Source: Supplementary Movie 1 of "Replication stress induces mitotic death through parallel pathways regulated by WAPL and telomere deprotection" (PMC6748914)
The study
The authors treat cultured human cells with drugs that disturb DNA replication, follow individual cells by long-term live imaging, and ask how the cells respond and which pathways are involved.

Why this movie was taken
It is part of the basic description of the drug response. The cells are HT1080 6TG, a p53-mutant derivative of the human HT1080 fibrosarcoma line. They receive either DMSO (the solvent control) or 1 µM aphidicolin, an inhibitor of family B DNA polymerases. Imaging is differential interference contrast (DIC) with a 20x objective; there is no fluorescent marker, so only cell shape and surface relief are seen. The condition is printed at lower right: the first frame is DMSO and the last is aphidicolin, so the two appear to be shown one after the other. The methods give one image every 6 min for up to 65 h. The clock at upper left reads day:hour; the last frame reads 2:11 (59 h). Whether it restarts between conditions is not stated. Scale bar 50 µm. Red > symbols mark some events picked out by the authors.

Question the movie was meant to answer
How do the cells behave over about two and a half days in aphidicolin compared with DMSO?

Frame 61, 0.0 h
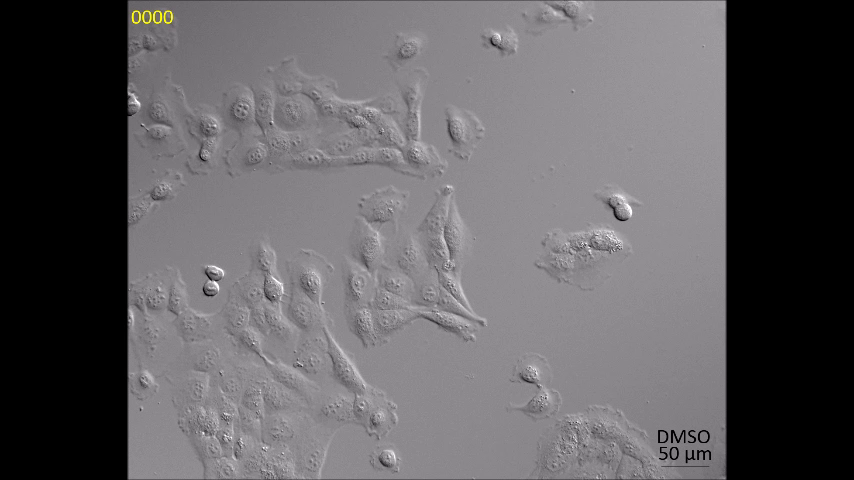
These are HT1080 6TG fibrosarcoma cells, a tumour line whose mutant p53 should weaken the checkpoint that normally holds damaged cells in G1 or pushes them toward arrest or death. An adherent cell of this kind grows and copies its DNA while spread flat, then loosens its adhesions and rounds up for mitosis, splits in two, and the daughters flatten again. Rounding is therefore the main cell-cycle readout here, since DIC shows relief but not DNA. Aphidicolin will later inhibit the replicative polymerases alpha, delta and epsilon. The question is whether stressed cells still enter mitosis, how they get through it, and whether they survive.

This DMSO population is healthy and cycling, with plenty of free substrate to grow into. Most cells are in interphase, spread in loose islands with nucleoli visible in their nuclei, and cells at the island edges extend thin, ruffled lamellae. A few are probably dividing or have just divided: one tall, rounded pair sits beside the large island and another lies near the isolated cluster. Two spreading cells in the close-up, still joined by a narrow strand with a small swelling, look like daughters finishing cytokinesis, with the swelling possibly a midbody. A single frame cannot exclude chance contact or dying cells among the rounded ones.

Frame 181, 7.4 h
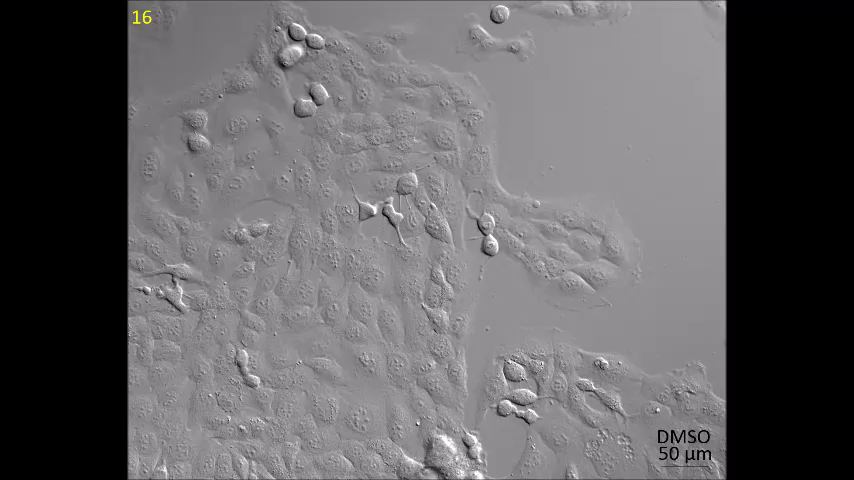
By the movie's own clock, 16 h have passed, about one cell cycle for many fast tumour lines, and the DMSO cells have used it to proliferate and fill space. Most of the islands have fused, and the gap inside the main sheet has all but closed as edge cells advanced on lamellae while new cells were added behind; a channel still separates the lower island. The isolated cluster grew from a few nuclei to roughly ten, partly by division and partly because the pair beside it joined, and has now met the main sheet.

Mitosis is brief and productive here. Several cells go from rounding to visible cleavage in about 0.5 to 0.8 h, some with a bright plate across the middle first, and their daughters flatten within about another hour. Daughters often look small and spindly on thin processes before they spread, so the spindly cells in the sheet's interior are probably also new daughters, though stressed cells could look similar.

Not every cell fits this pattern. One cell at the left island's edge rounds at about 3.7 h and is still round at 8.5 h, a loose round clump lands near the lower island and stays compact for hours, and a rounded pile persists at the sheet's lower margin. The control therefore has some background of delayed, loose or piled-up cells.

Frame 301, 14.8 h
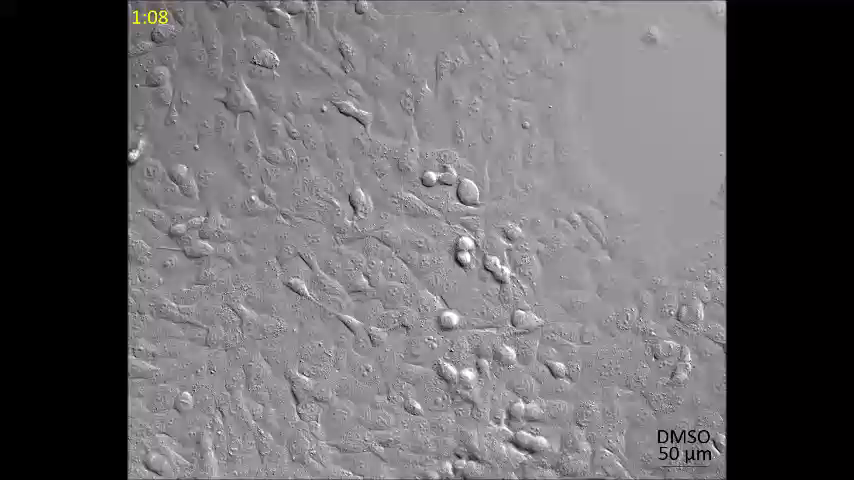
The DMSO cells keep dividing as they run out of room. Over these 16 clock hours they fill almost all the remaining substrate, leaving one bare corner. The channel that separated the lower island from the main sheet closes within about 5 h, and the bay beyond it fills more slowly as the edge advances, probably through both migration and new cells. Bare substrate falls from roughly a fifth of the area to under a tenth.

Crowding has not stopped entry into mitosis. Rounded cells and tight pairs keep turning up inside the packed sheet, and a pair at the closing channel is gone from that spot about 3 h later, consistent with quick division and respreading. Weak contact inhibition is common in tumour lines and would explain this.

Several spindly or rounded cells gather where the sheets met and now seem to sit on top of their neighbours. Some may be mitotic and others squeezed out or poorly attached; DIC cannot separate these. I see no widespread death, so this remains a proliferating baseline for aphidicolin.

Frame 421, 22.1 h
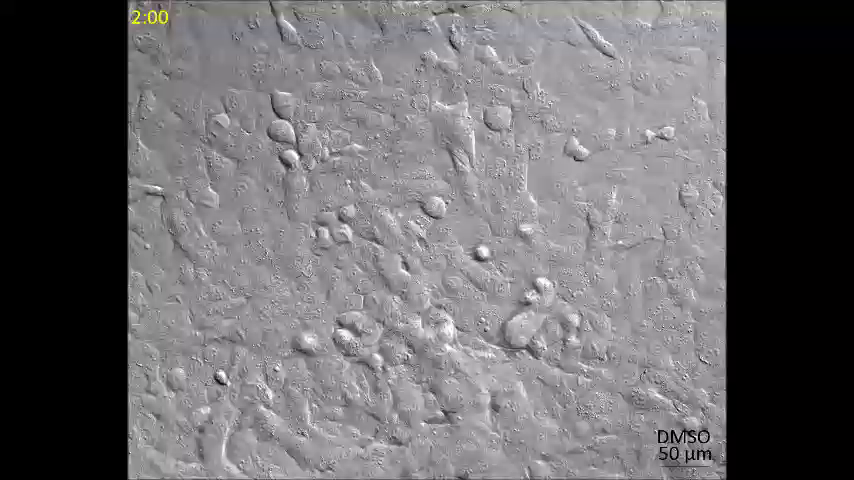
The DMSO cells have run out of substrate and are now stacking upward as well as filling sideways. The last bare corner shrinks steadily and is covered by about 13 of these 16 clock hours, with elongated cells advancing in from its margin.

From about 10 h into the interval, the crowded lower-centre region, where the sheets had met, thickens into ridges and mounds. Cells there overlap and lie at different heights, which supports the earlier suggestion that some sit on their neighbours. Continued division in a full layer, with weak contact inhibition, probably drives this; local contraction or partial lifting of the sheet could also raise ridges.

Rounded cells and tight pairs still appear in changing places after closure, so some cells probably still enter mitosis, though the overlap makes division rate hard to judge. Some small, compact rounded cells may be dying or loosely attached, but widespread death is not evident.

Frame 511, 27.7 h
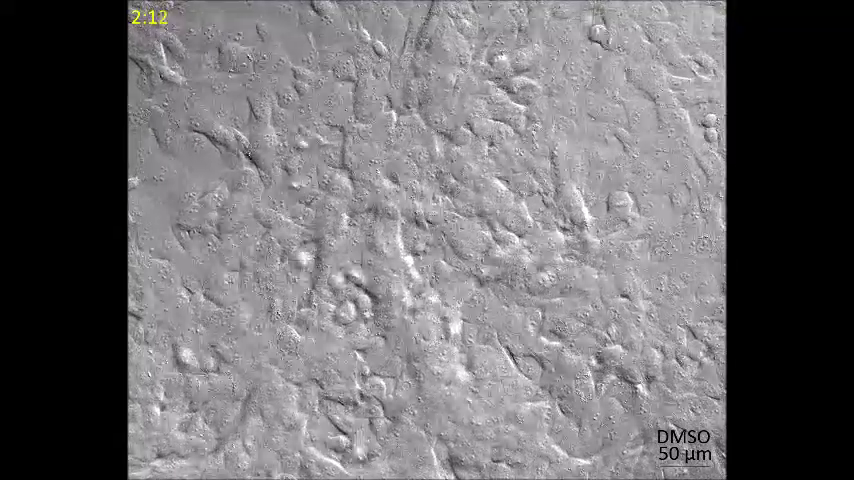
The DMSO cells keep piling up in a field with no free substrate, and over these 12 clock hours the uneven, overlapping growth spreads from the lower centre through much of the middle and upper sheet. The thick region is not static. Its cells form a broad dome about 4 h in, which then flattens, and a long ridge of overlapping cells stands there by the end. The large cells clumped beside it lose their outlines within about 2 h. Cells therefore still crawl and rearrange over one another, perhaps helped by contractile tension across the crowded layer.

Tight rounded pairs come and go at scattered sites, including one at the sheet's side now, so some division probably continues. Fewer isolated rounded cells stand out than at the start, which may mean slower proliferation from crowding or nutrient depletion, but cells at different focal heights are also harder to see. A few small, compact round cells could be dying, without any sign of widespread loss.

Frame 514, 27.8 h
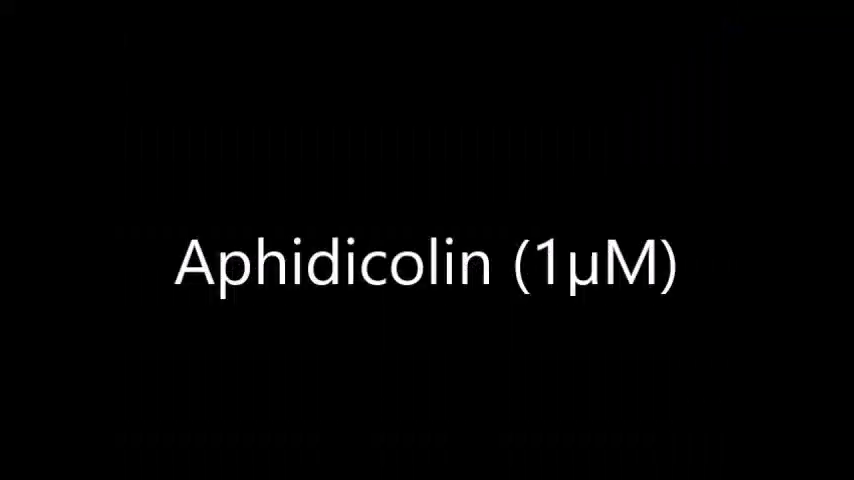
No cells are shown here: the movie passes from the DMSO culture, which ended at 60 h on its own clock as a crowded, overlapping layer, to the 1 µM aphidicolin condition. The abrupt change is therefore not a cellular response. Because the final aphidicolin frame reads 59 h, the clock must restart, so the two cultures can be compared by elapsed time.

Aphidicolin is known to inhibit polymerases alpha, delta and epsilon. Stalled forks expose single-stranded DNA and activate ATR and CHK1, which slow S phase and restrain mitotic entry. If that holds here, the cells should fill the substrate more slowly and perhaps enlarge as growth continues without division. Cells that escape with under-replicated DNA could stay rounded for longer in mitosis, then divide abnormally, respread without dividing or die. Mutant p53 may make such escape more likely. The DMSO baseline for comparison is brief rounding, daughter pairs and little obvious death.

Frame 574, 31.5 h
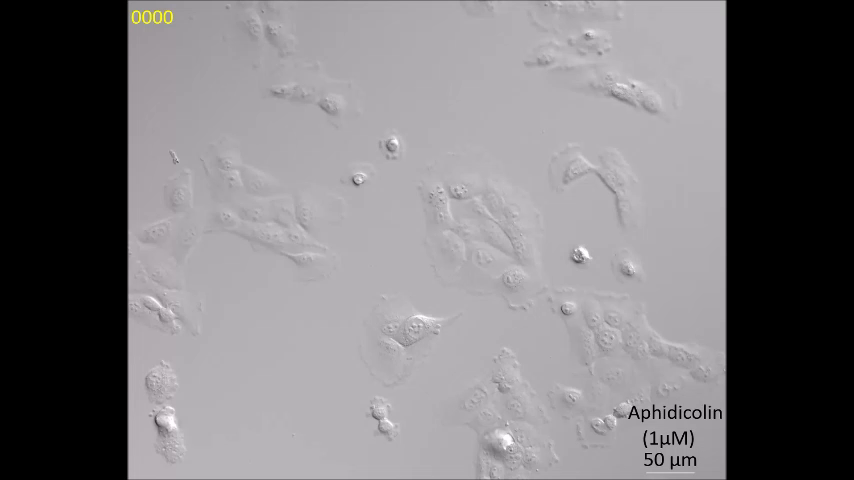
The aphidicolin culture begins as a growing HT1080 population that is sparser than the DMSO one was: about six tenths of the area is bare substrate, against roughly four tenths. Its clock reads zero, so elapsed times can be compared, but how much substrate is covered later must be judged against this lower start. Most cells are in interphase, spread in small islands with broad lamellae and nucleoli in their nuclei. Space will therefore not limit growth at first.

Tight pairs in the left-hand island, below the central islands and at the lower right look like daughters separating or respreading. Such early divisions would say little about the drug: cells already in G2 or mitosis have finished bulk replication, so a polymerase inhibitor should mainly catch those in, or later entering, S phase. How long the cells had been exposed before this frame is not given.

Some abnormality is present from the outset. A few small, compact round cells and rough-surfaced, possibly blebbing cells at the lower left may be dying or poorly attached, so they should not be counted later as drug-induced.

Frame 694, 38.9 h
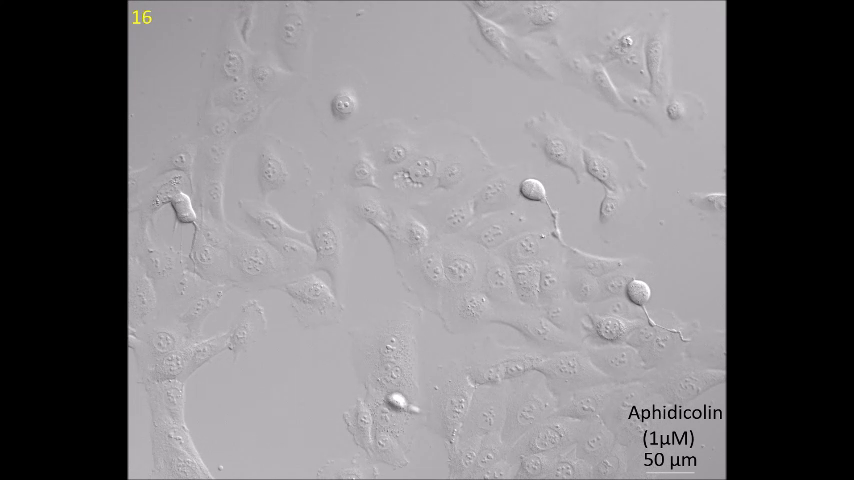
The aphidicolin cells go on growing and spreading over these 16 clock hours. The central and lower-right islands merge and bare substrate shrinks by roughly two fifths, though wide areas remain. Many cells now look broad and flat, with large nuclei and several prominent nucleoli. That fits growth continuing while S phase stalls, probably under ATR-CHK1 restraint, though spreading alone would also enlarge their outlines. The rough-surfaced lower-left cells spread within about 3 h, so they were probably just poorly attached.

Mitotic entry is not blocked, and early mitoses often succeed. In the central island a cell rounds at about 9.6 h, shows a plate and has cleaved by 10.9 h, almost as fast as in DMSO. Such cells had probably finished most of their replication.

One clear exception lies below the central island. A cell retracts and rounds at 1.3 h, stays round beside flat neighbours until about 6 h, then respreads without a visible furrow, leaving irregular clusters of nucleoli, as expected if it slipped out of mitosis with a misshapen nucleus. At 14.7 h a flat cell in that patch, probably the same one, crumples into a narrow strip and then a small ball, an early death.

That ball is one of the round bodies present now. The two on long retraction fibres rounded within about the last hour, and a third cell, at the left, is dividing.

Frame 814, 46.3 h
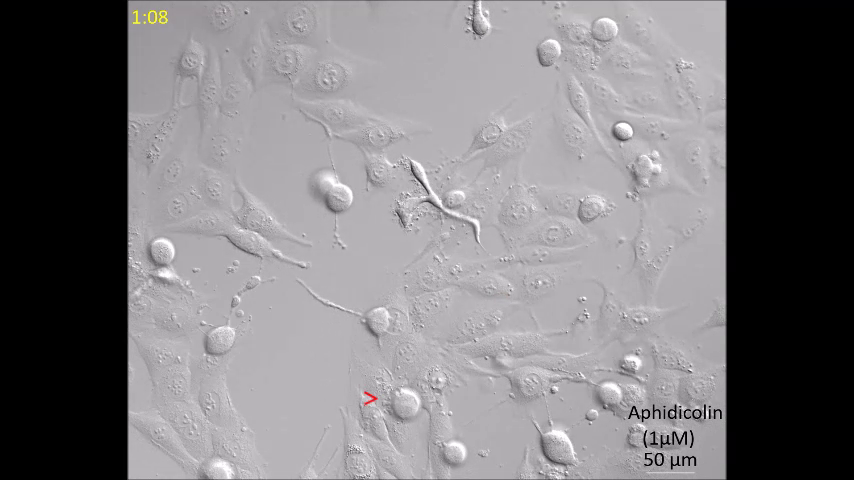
The aphidicolin cells now round up in much larger numbers, and mitosis turns from a brief event into a long, often lethal one. The change is gradual. At 17 h the lower tethered cell still divides into two daughters that spread, but the cell beside it furrows at about 18 h and its halves merge back into one mass. The upper tethered cell stays smooth and round from about 15.7 to 21 h, with a plate visible across it, then blebs and breaks up beside the authors' mark. Another marked cell rounds at 24.3 h and blebs at 30.7 h. DMSO cells cleaved within an hour, so these are delays of 5 to 6 h, as a persistent spindle checkpoint would give. The cell marked now has been round since about 27 h.

Smooth round cells rise from a few to more than a dozen, as if cells slowed in S or G2 were reaching mitosis together and then staying there. The paper's FUCCI movie supports the slowing: at this dose G1 (Cdt1-reporter) nuclei dwindle and S/G2 (geminin-reporter) nuclei accumulate over 32 h.

Death is not only from long mitosis. One flat cell with a large nucleus rounds at 30.7 h, blebs about 16 min later and collapses into a branched ribbon. Another lone cell, round from about 24 h, simply drifts away near 30 h.

About a quarter to a third of the substrate is still bare, but the culture started sparser than DMSO and its cells are flatter, so coverage alone does not measure proliferation.

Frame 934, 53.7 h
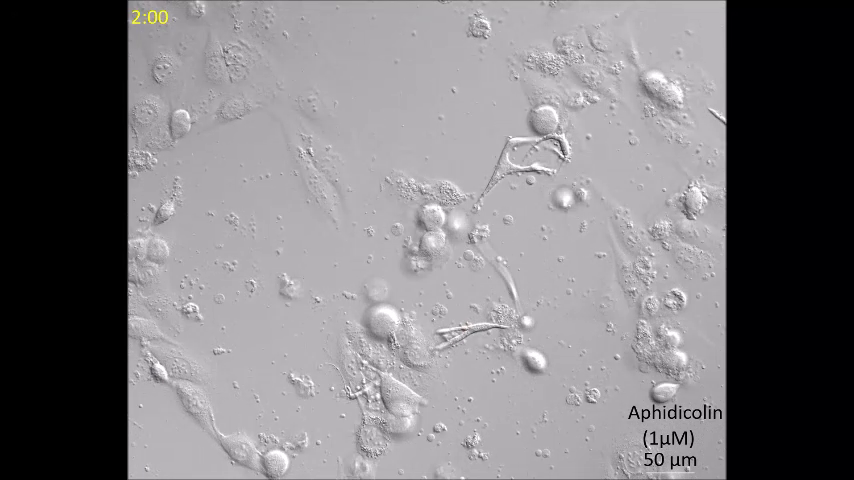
The aphidicolin culture now collapses, as death overtakes whatever proliferation remains. Smooth round cells are still plentiful until about 45 h on the clock, but the sheet breaks up, bare substrate widens again from about 30 h to 43 h, and by 48 h fragments and granular corpses litter the field; DMSO cells had covered all the substrate by about this age.

Many cells die straight from a prolonged rounded state. The cell marked at 32 h, round since 27 h, blebs at 33.6 h. Its round neighbour, marked later, is smooth from at least 32 h and blebs at 37 h. A cell round since about 30.5 h blebs at 35.7 h, and a marked cell that rounds at 41.3 h blebs at 46.7 h. Most of these took 5 to 6 h, against under an hour for a DMSO mitosis. Probably, under-replicated chromosomes hold up mitosis until apoptosis begins, without needing p53. Division has not stopped altogether, since one cell that rounded at 31 h cleaves at about 33 h and daughters reattach.

The corpses change shape in a set order: blebs first, then within about an hour a smooth, branched ribbon, which in some cases later draws up into a ball. Ribbons are therefore a late stage of dying.

Not all the death need be mitotic, as several flat cells turn granular. A string of neighbours rounds together at 37 h and blebs from 43 h, which could be linked mitoses or detachment. A few spread cells survive at the left.

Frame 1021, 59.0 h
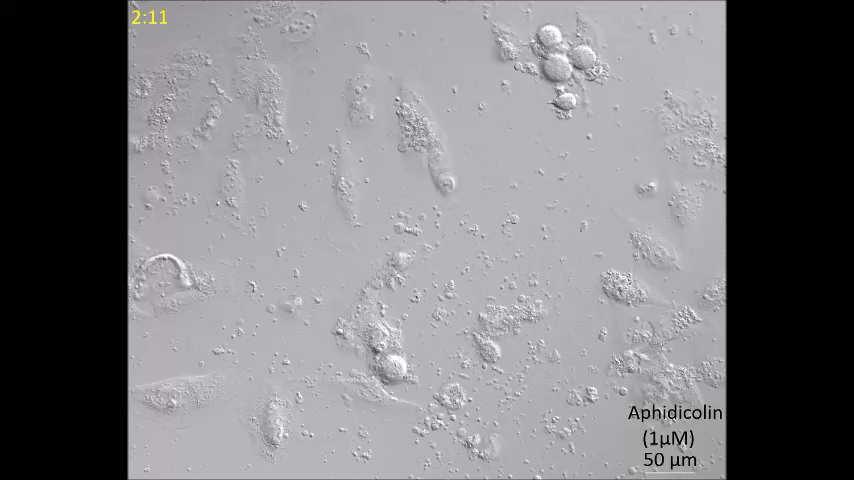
The aphidicolin culture is nearly spent: over these 11 clock hours cells keep rounding, but death removes them faster than division replaces them. Granular remains cover most former islands, whereas DMSO cells were a crowded, overlapping layer by this age.

Rounded cells continue to die. The large round cell left of centre at 48 h blebs within half an hour and a ribbon lifts from its place by about 49.6 h. Flat, nucleated cells are then exposed there; they were probably underneath, so this need not be mitotic slippage. A smooth round cell below centre lasts until about 55.7 h and is rough within an hour, consistent with apoptosis from mitosis or after detachment.

Spread cells also leave the flat state. Of the two flat cells, one rounds abruptly at 55.5 h and is still round, with a roughening edge, at the end. The other keeps a clear nucleus until about 58 h, then shrinks and its nuclear region turns dense and granular.

A cluster at the upper right rounds one cell after another between about 53 and 56 h, which fits separate mitotic entries better than the group peeling off together. Its first round cell breaks up at 56 to 57 h, about 4 h after rounding, while others stay smooth for at least 4 h. The left-hand survivors are now mostly granular, leaving few intact spread cells.

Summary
HT1080 6TG cells copy their DNA while spread, round up to divide, then respread as daughters. In DMSO this cycle kept turning, and timed cells went from rounding to cleavage in under an hour. By the movie's clock, most islands had joined by about 16 h, nearly filled the substrate by 32 h and covered it by about 45 h. The cells then overlapped and piled up until 60 h, with little obvious death.

In aphidicolin, the cells started sparser and grew broad and flat over the first 16 h, while several still rounded and divided normally. One early cell stayed round for about 5 h and respread without dividing. Between 16 and 32 h, smooth round cells rose from a few to more than a dozen. Marked cells typically stayed round for 5 to 6 h, then blebbed and broke up. Death dominated by 48 h, and by 59 h granular remains covered most former islands. Probably, stalled forks delayed S phase and G2, then cells with under-replicated DNA entered a prolonged mitosis and often died there. Mutant p53 may have allowed that entry, but DIC shows neither DNA nor checkpoint activity.

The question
The movie answers the overall comparison clearly: DMSO cells proliferate to an overlapping layer (0 and 48 h on the clock), whereas aphidicolin cells accumulate in the round state (32 h, including a marked cell) and mostly die (59 h). Ages can be matched because the clock restarts, but coverage should not be compared directly, since the drug culture began sparser.

It also answers much of how individual cells behave. In cells followed every 16 min, mitosis lengthens from under 1 h to 5 to 6 h and ends in blebbing, and a plate is visible in at least one arrested cell. The paper's H2B movie shows condensed chromosomes in similar round cells as they die. Other fates occur: clean division, a furrow that regresses, probable slippage, drifting away and death from the flat state. The movie shows one field per condition and cannot establish the pathway, fate frequencies or p53's role.

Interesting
1. Round cells became abundant only after about a day in drug. Both causes probably contribute: the paper's FUCCI movie shows S/G2 nuclei accumulating over the first 32 h, and single mitoses here last many times longer than in DMSO. I am sure of the rise and the longer mitoses, less sure of each share. FUCCI and H2B in the same cells, tracked from known cycle stages, would separate entry rate from duration.

2. Spread cells also died. One patch with a probably slipped cell lost a flat cell at 14.7 h, and another flat cell rounded at 30.7 h and blebbed about 16 min later. This could be interphase death from fork damage, delayed death after slippage, or very rapid death at mitotic entry. I am confident of death, not of history. Lineage tracking with H2B and a caspase reporter, with and without an inhibitor of mitotic entry, would test it.

3. Several dying cells turned into smooth, branched ribbons. In the cells I could follow, the ribbon came within about an hour after blebbing, and some later drew up into a ball, so it is a late stage of death. Contraction of the corpse between remaining attachments may shape it. I am sure of the order, not its cause. Actin and membrane-integrity imaging, with ROCK or caspase inhibition, could test this.

